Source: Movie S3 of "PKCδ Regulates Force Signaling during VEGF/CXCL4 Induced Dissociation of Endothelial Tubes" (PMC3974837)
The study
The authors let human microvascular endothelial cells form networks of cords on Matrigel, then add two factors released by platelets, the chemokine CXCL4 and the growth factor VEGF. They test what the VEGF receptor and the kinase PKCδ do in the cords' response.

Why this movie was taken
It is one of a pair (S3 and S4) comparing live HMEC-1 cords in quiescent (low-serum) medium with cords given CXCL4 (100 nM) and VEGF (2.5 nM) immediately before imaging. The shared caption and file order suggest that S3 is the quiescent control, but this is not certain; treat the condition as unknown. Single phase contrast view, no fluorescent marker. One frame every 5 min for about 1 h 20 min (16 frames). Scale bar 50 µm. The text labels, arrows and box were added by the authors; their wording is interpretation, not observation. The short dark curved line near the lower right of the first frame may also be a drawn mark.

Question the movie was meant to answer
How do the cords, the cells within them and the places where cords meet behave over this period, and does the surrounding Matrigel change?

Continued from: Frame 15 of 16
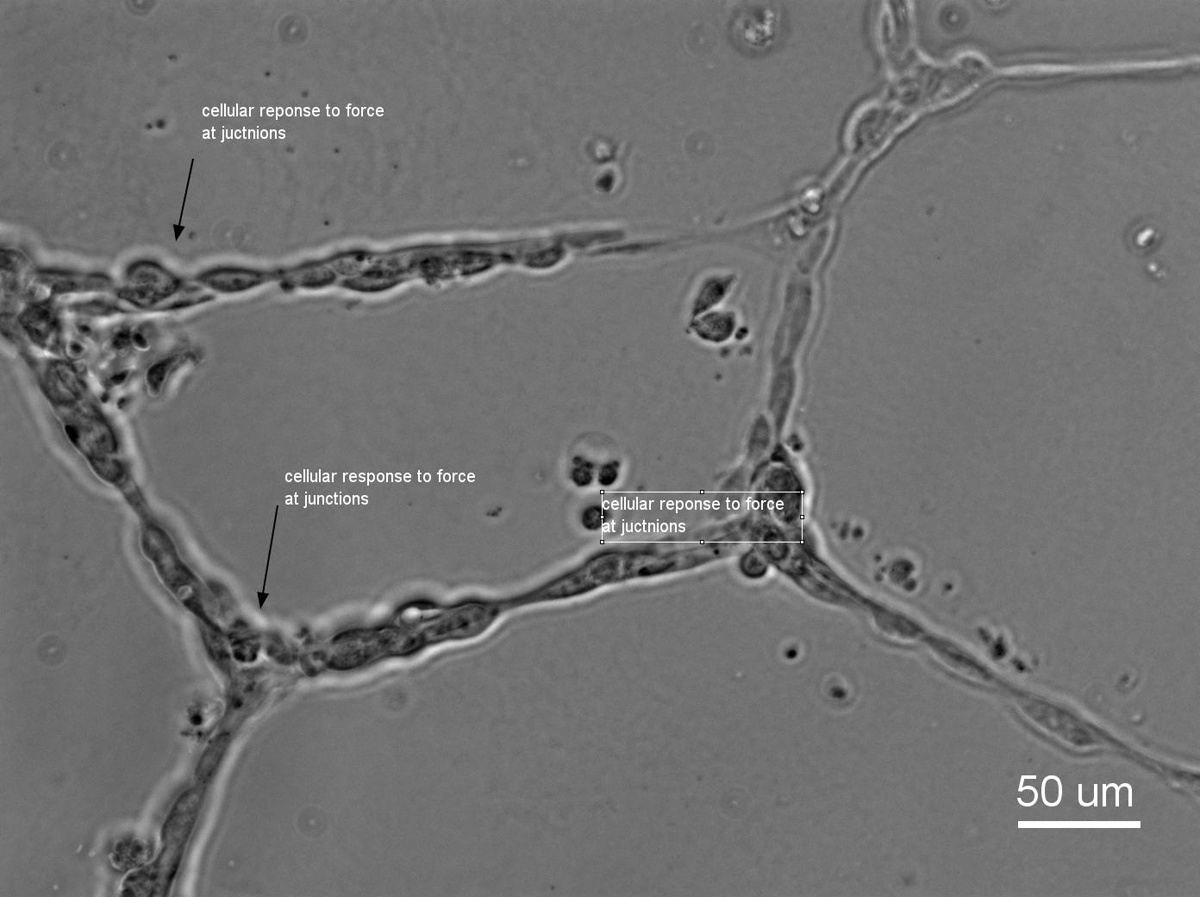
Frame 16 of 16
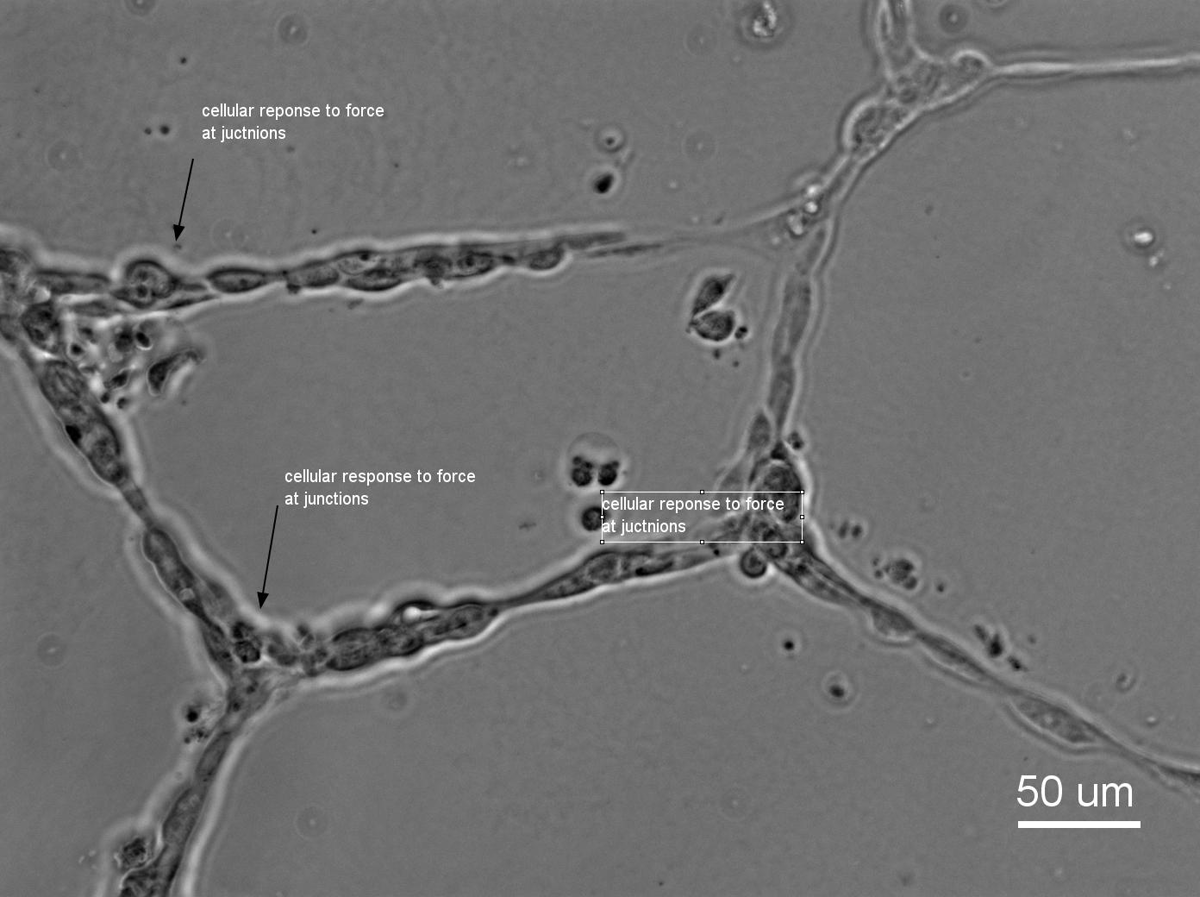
The network ends intact, with its cells still adjusting inside the cords. In the upper cord, the oval cell and its neighbour near the left node slide another 1.5–3 µm toward mid-cord while the stacked round cell beside the node and the gel bodies next to it hold still, so the gap between them widens, spanned by thin processes. Unlike the preceding shift, which node and gel largely shared, this one lies within the cord and favours local shortening there. The far tips barely move and the faint strand still reaches the neighbouring cord, suggesting that adhesion there now balances the pull.

In the left cord, the narrow neck persists and lengthens by another 2–3 µm, while the outline above it looks smoother, perhaps because those cells are packing more tightly. The lobed cell at the lower left node and the lower cord's dark cells hold their places.

Over the movie, cells shortened, slid and thinned at their links without any cord visibly breaking, and features from several sides moved inward, which points to gel displacement without visible wrinkles. This field alone cannot be assigned to quiescence or to CXCL4 and VEGF.

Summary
HMEC-1 cords behave here as contractile cables joined at multicellular nodes. Actomyosin tension, inferred but not measured, probably shortens the cells while cell–cell contacts and matrix adhesions hold the cords in place. The upper cord shows this best. In the first 20 min (frames 1–5) most of its length slides about 16 µm toward the left node and is compacted there; later the shortening moves to its far half. Its tapered end withdraws about 20 µm by 20 min, roughly another 25 µm by 60 min (frame 13), then only 1–2 µm by 75 min. The neighbouring cord follows by about 14 µm, so the gap grows by about 30 µm, bridged by a faint strand throughout. In the lower cord, the contact between dark cells slides about 30 µm toward its left node by 60 min, then stops; the left cell shortens and its neighbour is drawn out, while the nodes come only about 10 µm closer. The right side and nearby gel bodies move roughly 10–17 µm left and upward, and the cord below the lower left node moves about 15 µm up, while the left nodes move about 2–6 µm net. At the left node two cells stack under one outline (frames 7–11), and the left cord develops a narrow neck (from about 50 min). Slowing suggests that pull and resistance approach balance, although loss of contractility would look similar.

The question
The movie answers this partly. Cords shorten unevenly but stay connected (frames 1–16); their cells slide, become more oval, stack at a node and thin at contacts; and nodes persist while shifting and rearranging. The upper cord's strand (frames 5–16) and the left cord's neck (frames 11–16) show weak links stretching without visible breakage.

Matrigel change is indirect: no wrinkles or tracks appear, but bodies beside the cords move inward from different sides (compare frames 1, 9 and 16), by amounts that one stage shift cannot explain. Tracked features fit a contraction of about 5% in area. Other work describes Matrigel as creeping under cell contraction (PMC6834294). Some bodies clearly drift in the medium. The movie cannot measure force, reveal lumens, identify its treatment or test VEGF receptor or PKCδ. The paired movie, S4, also stays connected and contracts more (about 14% by the same fit), but one differently shaped field per movie cannot separate treatment from geometry; replicates and inhibitors are needed.

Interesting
1. Contraction slows. Both the upper and lower cords shorten quickly, then almost stop by 60–75 min, and S4 also slows after its first 30–40 min. The network may be relaxing after medium exchange or warming, independently of any factor. The slowing is clear; its cause is a guess. Imaging before and after a mock medium change, and inhibiting myosin, would test it.

2. Cords become beaded. Smooth spindles become oval bodies separated by necks, especially in the upper, left and lower right cords. Cells may be shortening while their contacts remodel, or sliding out of overlap. I am moderately sure of the beading, since focus shifts exaggerate it. VE-cadherin, actin and membrane reporters would distinguish these.

3. The surviving strand meets the neighbouring cord through a pale, web-like base, clearest in frames 13–16. A faint concave edge is already there in the first frames, so the web may be an old attachment made clearer by focus. The last link could be cell–cell rather than cell–matrix, but confidence is low. Mosaic-labelled cells would show whose membrane it is, and laser-cutting the strand would test whether it bears load.

